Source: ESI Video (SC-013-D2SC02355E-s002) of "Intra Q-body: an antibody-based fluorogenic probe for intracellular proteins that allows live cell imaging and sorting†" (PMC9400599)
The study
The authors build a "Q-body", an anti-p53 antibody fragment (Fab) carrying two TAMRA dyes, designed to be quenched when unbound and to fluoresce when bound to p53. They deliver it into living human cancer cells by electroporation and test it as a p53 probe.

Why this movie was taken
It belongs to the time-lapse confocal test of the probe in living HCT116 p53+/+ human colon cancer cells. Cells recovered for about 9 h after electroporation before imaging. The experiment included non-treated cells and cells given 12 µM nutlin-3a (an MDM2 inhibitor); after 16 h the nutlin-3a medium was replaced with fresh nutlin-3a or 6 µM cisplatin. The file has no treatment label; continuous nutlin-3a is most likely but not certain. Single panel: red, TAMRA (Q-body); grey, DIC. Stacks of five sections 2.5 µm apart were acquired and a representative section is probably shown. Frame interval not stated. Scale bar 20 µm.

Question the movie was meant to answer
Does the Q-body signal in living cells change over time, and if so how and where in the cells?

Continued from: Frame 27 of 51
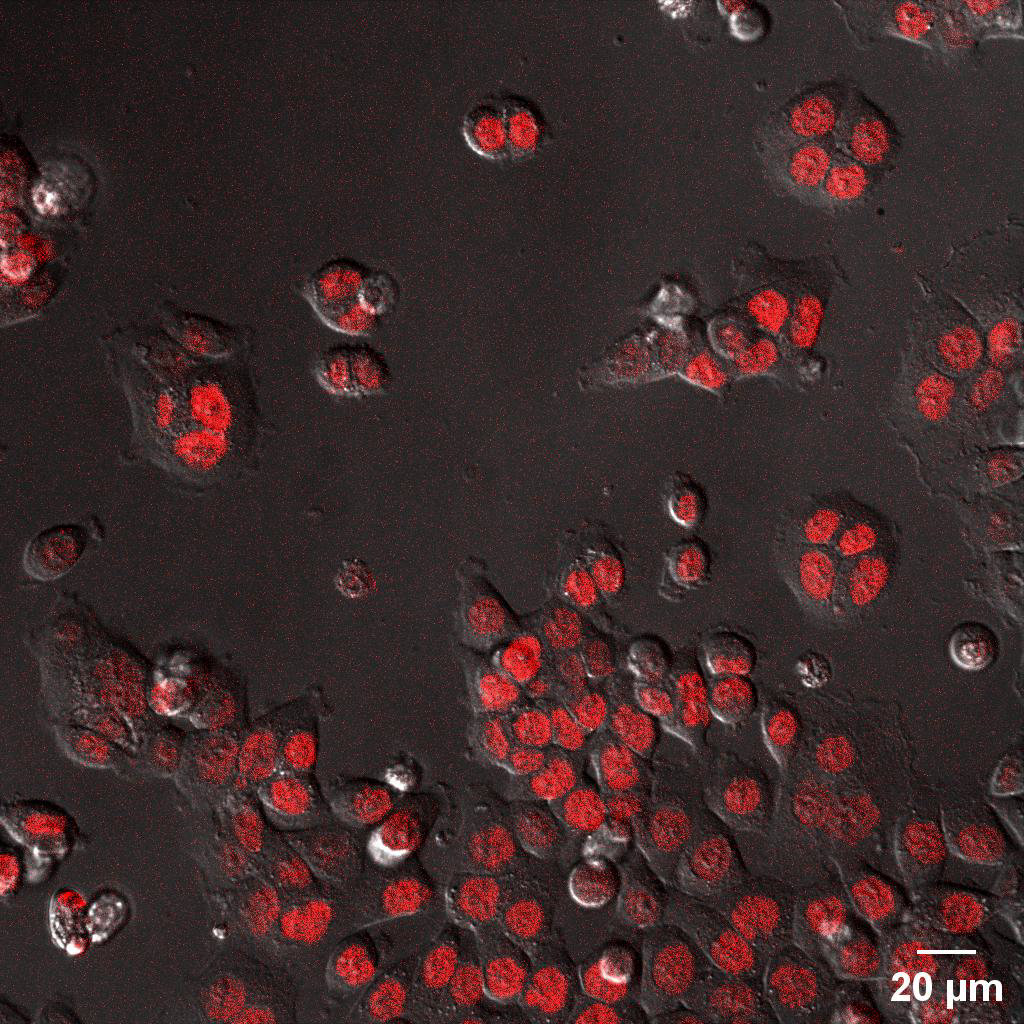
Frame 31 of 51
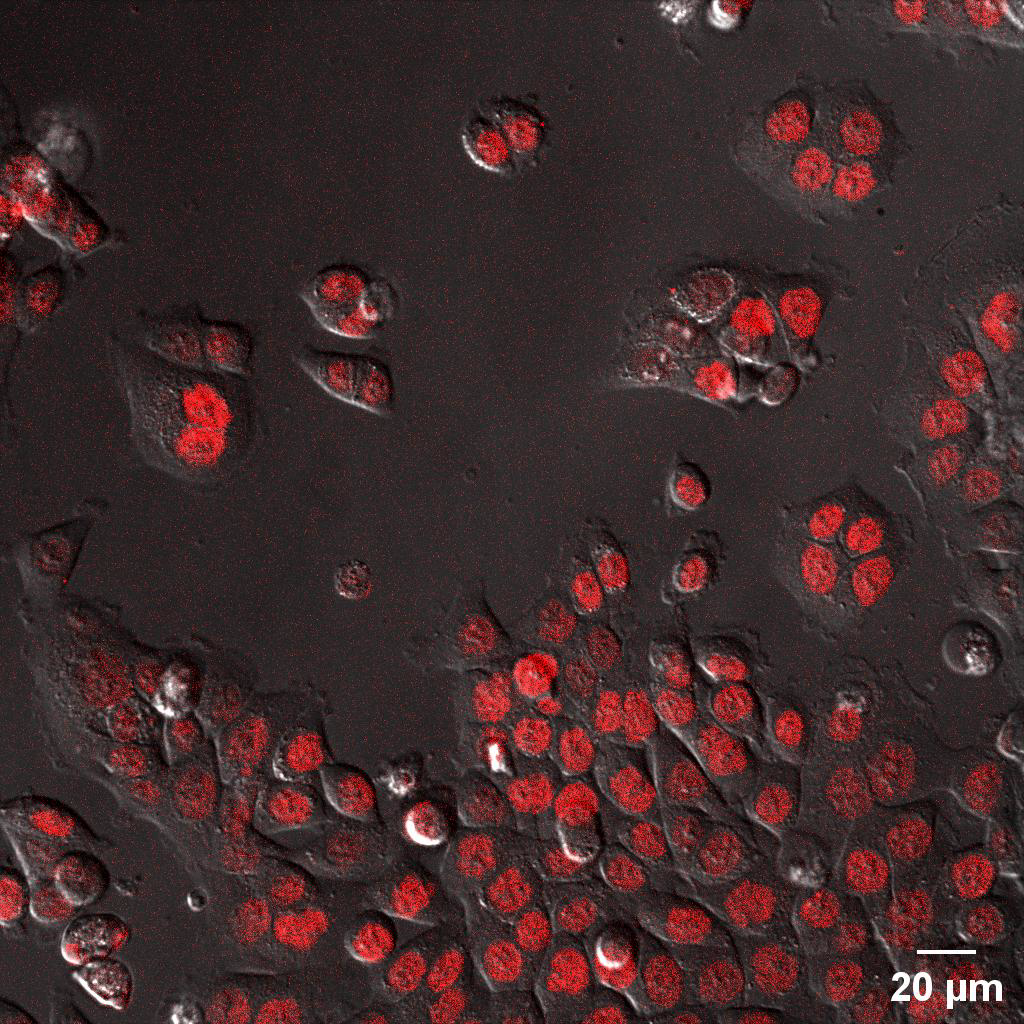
The cells are still leaving and entering mitosis while the sheet tightens, and interphase nuclei hold a steady Q-body signal. The sphere beside the elongated island neither collapsed nor visibly cleaved: it rounded up again, then flattened within a frame into one large cell with a faint, apparently single nucleus. This would fit mitotic slippage (exit without division) or late reattachment of a daughter. Across the island, a labelled cell rounds up and its nuclear TAMRA becomes dim and diffuse, probably at nuclear envelope breakdown. The sphere deep in the sheet appears to cleave, and labelled nuclei soon occupy its place.

Adhesion is also still recovering: the small round pair stretches into a spindle without brightening, weakening flattening as a cause of higher signal. Clear borders now divide the four-nucleus island into separate cells.

At the sheet's edge, one cell shrinks into a dense, refractile remnant, probably dying. The second shrunken floating cell, which once held a bright compact lump, swells a clear bleb and loses most of its remaining TAMRA, probably as its membrane fails after apoptosis.

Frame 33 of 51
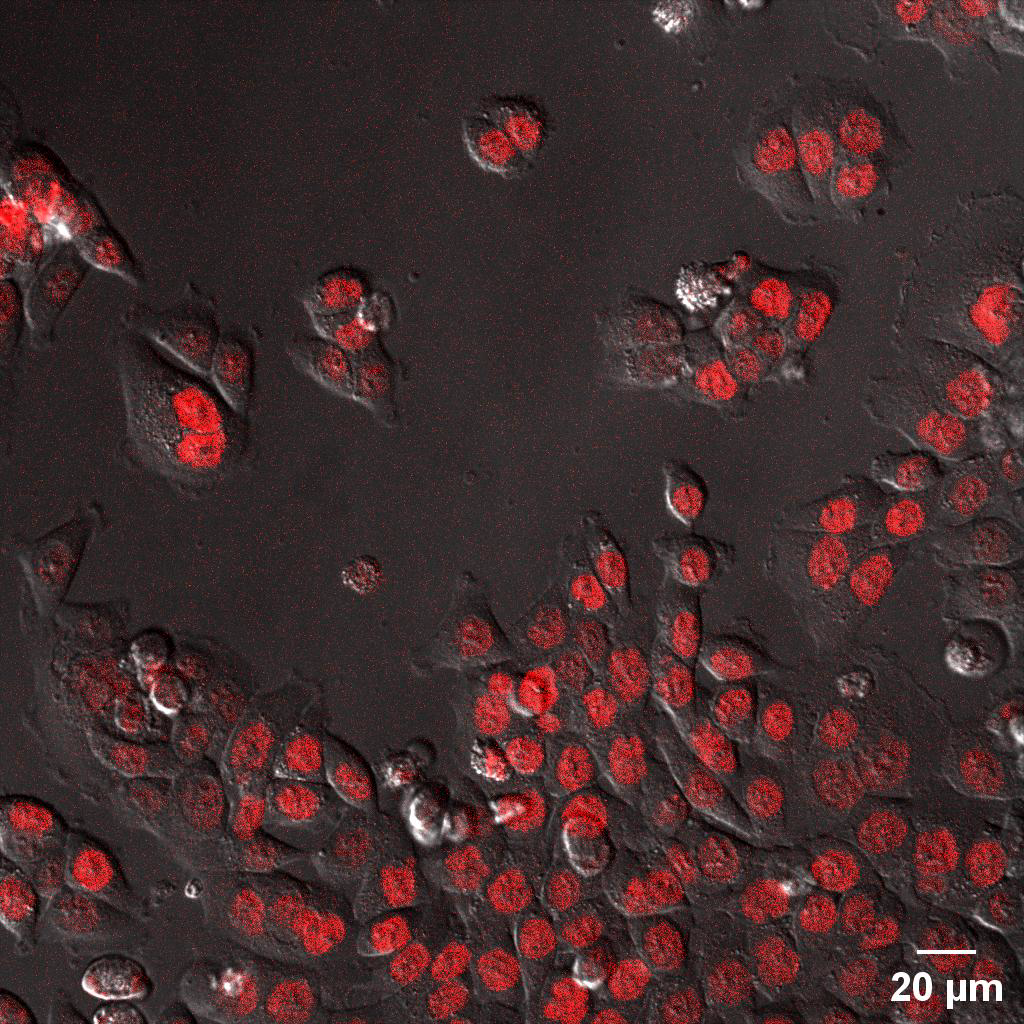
The cells are still pulling scattered clones into one sheet, while the cell that left mitosis abnormally appears to die. Beside the elongated island, the large, faintly labelled cell that had flattened contracts into an oval within a frame, then becomes a shrunken, granular body with a small bright fragment next to it. This looks like apoptosis and fits the death that can follow prolonged mitosis or slippage, with or without p53, so its flattening was not recovery. Across that island, the round mitotic cell is gone and two small nuclei, much dimmer than the nucleus that was there before, appear in its place, probably its daughters regaining probe.

Cells at the sheet's tip stretch toward the lone cells above, the four-nucleus island joins its neighbours, and the spindle pair meets the pair above it, consistent with migration and new junctions. A rounded cell perched at the sheet's edge becomes a dim, diffusely labelled sphere and then two or three lobes; division or collapse would both fit.

Interphase nuclei stay at similar brightness, so the plateau holds through spreading, contact and nearby death, with no sign of a new p53 rise.

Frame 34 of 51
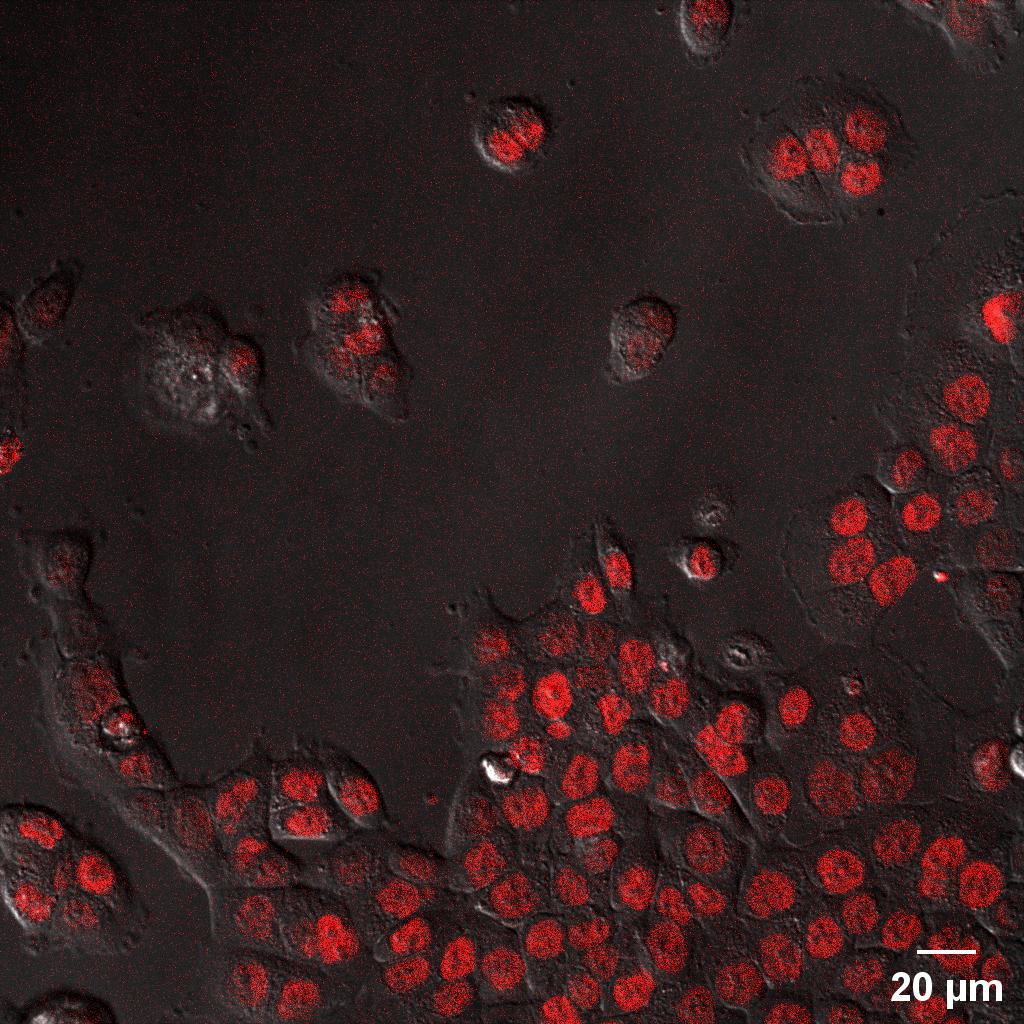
The culture has lost its weakly anchored cells within a single frame, too abruptly and widely for separate deaths. This is probably the 16 h medium exchange, when flow tears off poorly attached cells. Most floating debris has gone, the upper-left clump is largely missing, and the elongated island is reduced to what looks like its dim daughter pair, drawn into one rounded body. Cells at the sheet's tip are lost too, while the interior, held by matrix and neighbour contacts, stays nearly intact.

The large bright binucleate cell is replaced by a granular body almost without TAMRA, beside a neighbour that keeps its nuclear signal. Membrane rupture would release the Fab, although the cell may have detached instead.

Surviving nuclei keep roughly their earlier Q-body brightness, so the exchange brings no immediate p53 response. It does not reveal whether fresh nutlin-3a or cisplatin was added. Because several bright cells were lost, later field averages could fall without any drop in p53 per cell.

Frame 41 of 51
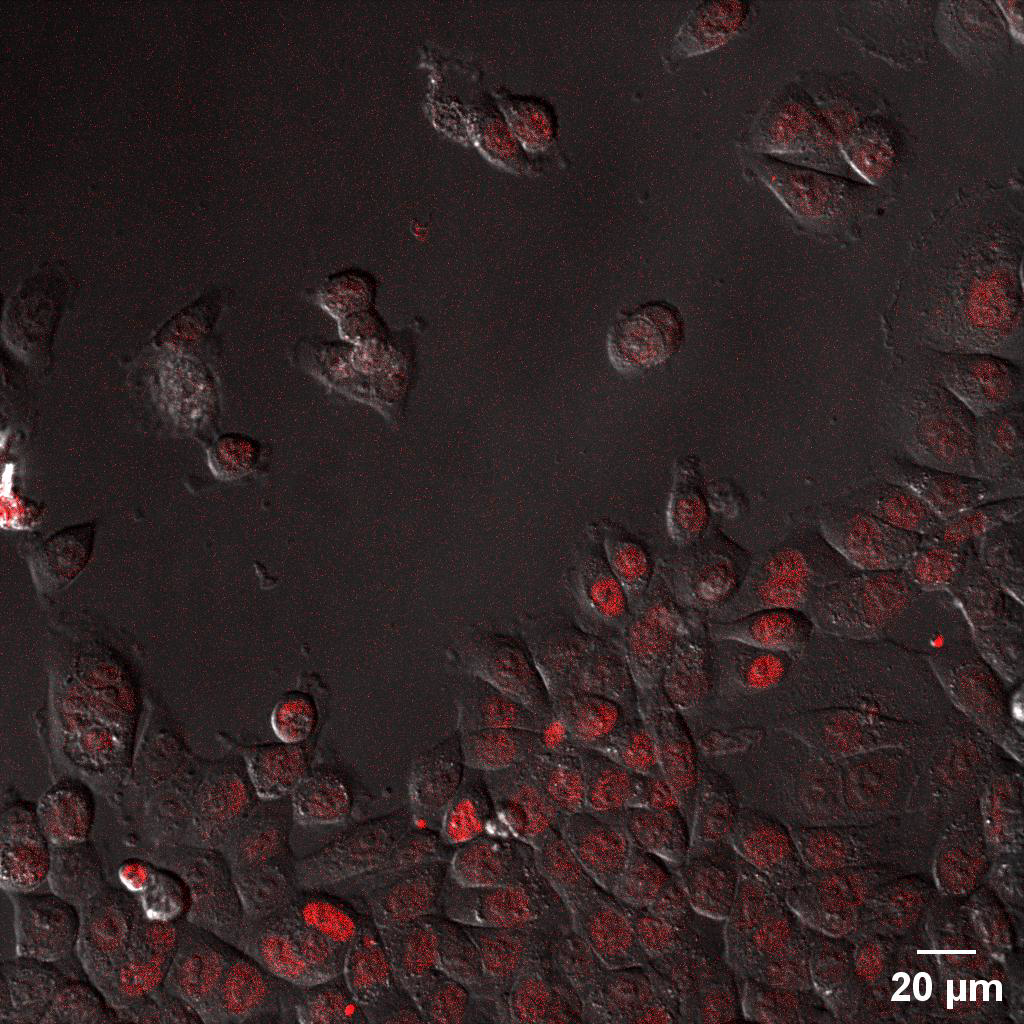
Cells across the culture have lost more than half of their nuclear Q-body signal, ending the plateau. The fall starts in the frame after the presumed medium exchange, is steepest over the next three frames, and levels off about five frames after it with the typical nucleus down about 60%. It is therefore not a one-step focus jump. Nuclei that stay in place dim too, including those of the upper four-nucleus island, which lose about 70%, so loss of bright cells cannot explain it. If nutlin was replaced by cisplatin, freed MDM2 could destroy p53, requenching the Fab or taking it along; in other cancer cells p53 begins to decline about 30 minutes after nutlin washout (PMC8773640). This would argue against continuous nutlin. Probe degradation, bleaching or gradual defocus remain possible, though a few nuclei, including one of the edge pair, hold most of their signal beside neighbours that dim.

The surviving cells remodel as they dim: the sheet's cells elongate and pull lone cells in, and clear seams separate the island's cells. Division is no longer obvious; one round cell near the lower-left edge persists without cleaving. Several lone cells look granular but stay attached, while a floating body with a compact bright lump shows continuing death.

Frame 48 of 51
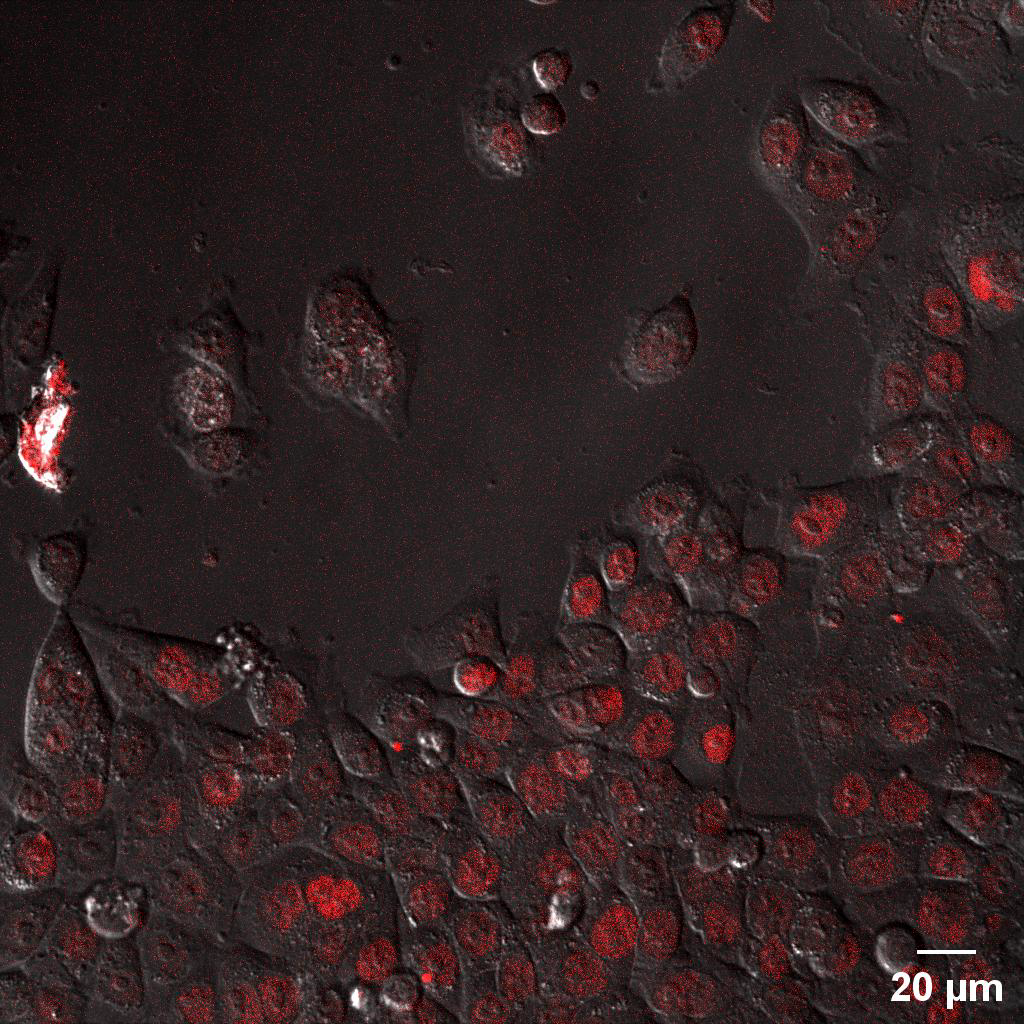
The cells keep closing the sheet, and their Q-body signal stays at the lower level without falling further: most nuclei are dim but evenly labelled around dark nucleoli. In the upper four-nucleus island the cells spread apart and their nuclei brighten by about a quarter. Unchecked bleaching or p53 destruction should have dimmed them further, so a lower steady state is likely, with residual or newly stabilised p53. Flattening into focus could contribute, and nonspecific retention remains possible.

At the lower-left edge, the long-lived round cell spreads at last with its nucleus labelled, then rounds up again within a frame and breaks into a blebbed cluster nearly without TAMRA. This resembles apoptosis after a failed attempt to anchor. A lone cell above joins the group through a thin process.

Division has not ceased. In the upper pair, one cell rounds up with its TAMRA spread throughout and within a frame becomes two equal round daughters. A pale rounded cell inside the sheet also gives way to two bodies, though bright granules there make death possible. The granular cells on the open side remain attached with faint nuclei, so they may be stressed but living.

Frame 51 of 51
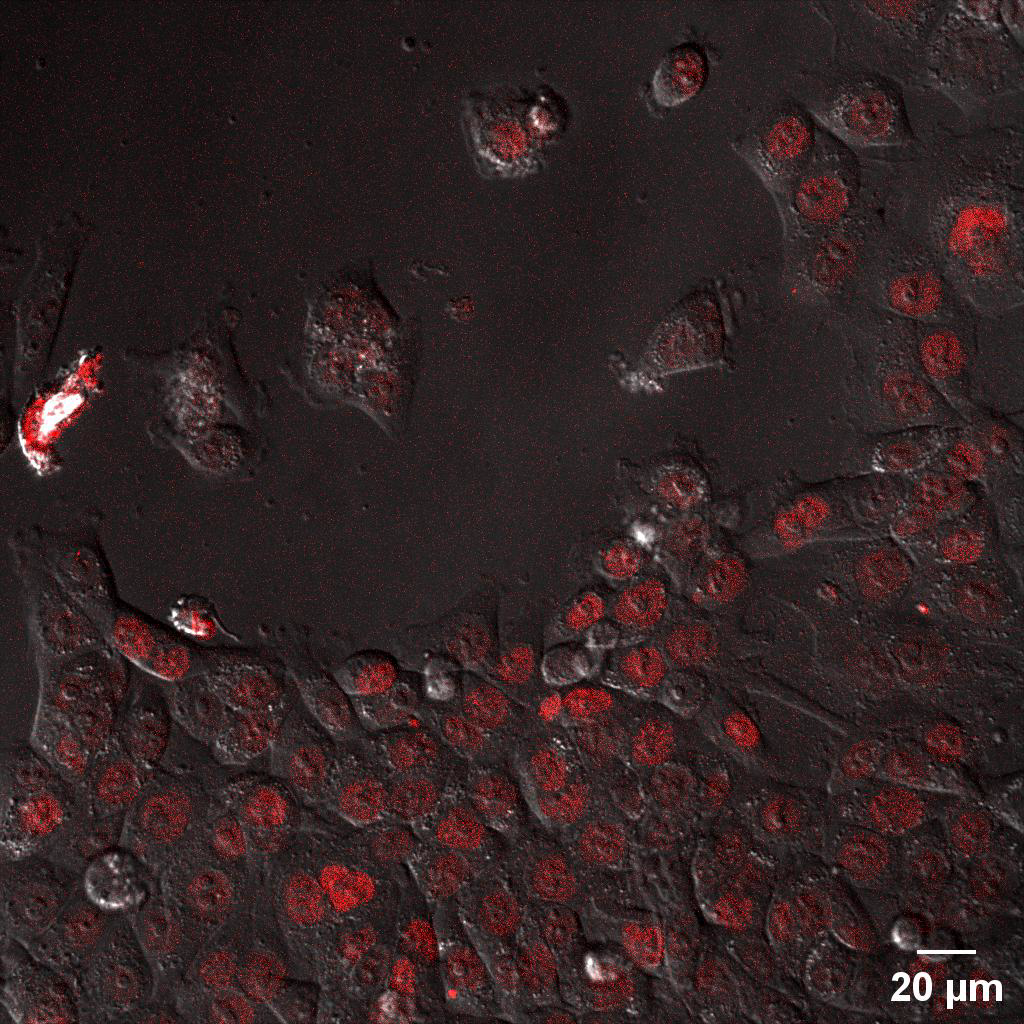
The cells close ranks along the sheet's free edge while most nuclei keep the lower Q-body level, so the movie ends near a steady state. The upper four-nucleus island is an exception: its nuclei brighten further, to less than half of their plateau level, through renewed p53 binding or better focus. The lone cell joined by a thin process is drawn fully into the margin, where a taut binucleate cell lines a smooth concave arc, probably under actomyosin tension. Another lone cell fans out a ruffled front with debris at its rear, as in lamellipodial migration. A brightly labelled round cell flattens along the edge without losing signal.

At the cluster's edge a pale cell rounds up and two round bodies follow, probably a division, so arrest is still incomplete. The two new daughters in the upper pair shrink into one irregular, granular mass, so at least one is probably dying soon after division. A cell at the sheet's tip breaks into a blebbed, refractile remnant, probably apoptosis.

Signal thus rose, plateaued, fell after the presumed exchange and steadied, staying mainly nuclear; without untreated or p53-null cells, p53 binding remains likely but unproven.

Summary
In HCT116 cells, MDM2 keeps p53 low by marking it for destruction; nutlin-3a blocks this, and the Q-body should brighten on the p53 that accumulates. The frame interval is unknown, so times are frame numbers, starting about 9 h after electroporation. At frame 1 most cells are round, with modest TAMRA signal in their nuclei. They spread and divide, and nuclear signal rises by about half by frame 9 and creeps up to about 1.6-fold by frame 17. Until frame 34 they re-form a sheet and interphase nuclei hold a plateau, while mitotic cells disperse the probe and daughters regain it. Many poorly attached cells die. At frame 34 numerous loose cells vanish at once, probably at the 16 h medium exchange, yet surviving nuclei are still at plateau brightness. Over the next five frames the typical nucleus loses about 60% of its signal. Nuclei then hold this lower level to frame 51, with slight local recovery, while the sheet closes ranks, division becomes rarer and some cells still die. Falling p53, probe loss, bleaching and focus drift could each contribute to the dimming.

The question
The movie answers this partly. Signal in living cells does change: it rises to about frame 17, mostly before frame 9, plateaus to frame 34, falls between frames 34 and 39 and then steadies to frame 51. It stays mainly nuclear and spares nucleolus-like patches, except in mitosis, when it spreads through the cell. If frame 34 is 16 h after frame 1, frames are about half an hour apart and the fall takes two to three hours. That is not too fast for p53, which in other cancer cells starts to decline about 30 minutes after nutlin washout (PMC8773640). Sizes come from displayed brightness, and flattening or focus may exaggerate the early rise, although a round cell that had not spread also brightened by about half. The movie does not show that p53 causes the changes, because it includes no p53-null, untreated or always-on dye control and no treatment label. The later fall fits poorly with uninterrupted p53 stabilisation, but cannot identify the drug.

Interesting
1. Daughters regain nuclear probe within one to three frames of cleavage (frames 16–33). This could mean import with p53 or retention by a nuclear partner. The reconcentration is clear, the cause uncertain. Test: a non-binding Fab and p53-null cells, with photobleaching recovery.

2. Division continues through the plateau, although in p53 wild-type HCT116 clones nutlin arrests cells in G1 and in a tetraploid G1-like state (PMC4224386). The cells may be untreated or responding late, or the Fab may interfere with p53's function. The divisions are mostly clear; the last idea is a guess. Test: p21 and EdU staining in probe-loaded and unloaded cells, with and without nutlin.

3. Abnormal mitosis precedes death in two cells. A large multinucleate cell rounded, spread again without separating and fragmented (frames 15–26); another stayed round for about nine frames, flattened without visible cleavage, then shrank (frames 20–33). A third cell with unequal nuclei never divided. Electroporation-induced fusion, failed cytokinesis or mitotic slippage could explain them. I am fairly sure of the sequences, less of their origin; in one island separate neighbours mimicked a multinucleate cell. Test: membrane and histone markers from electroporation onward, with mock-electroporated and p53-null controls.

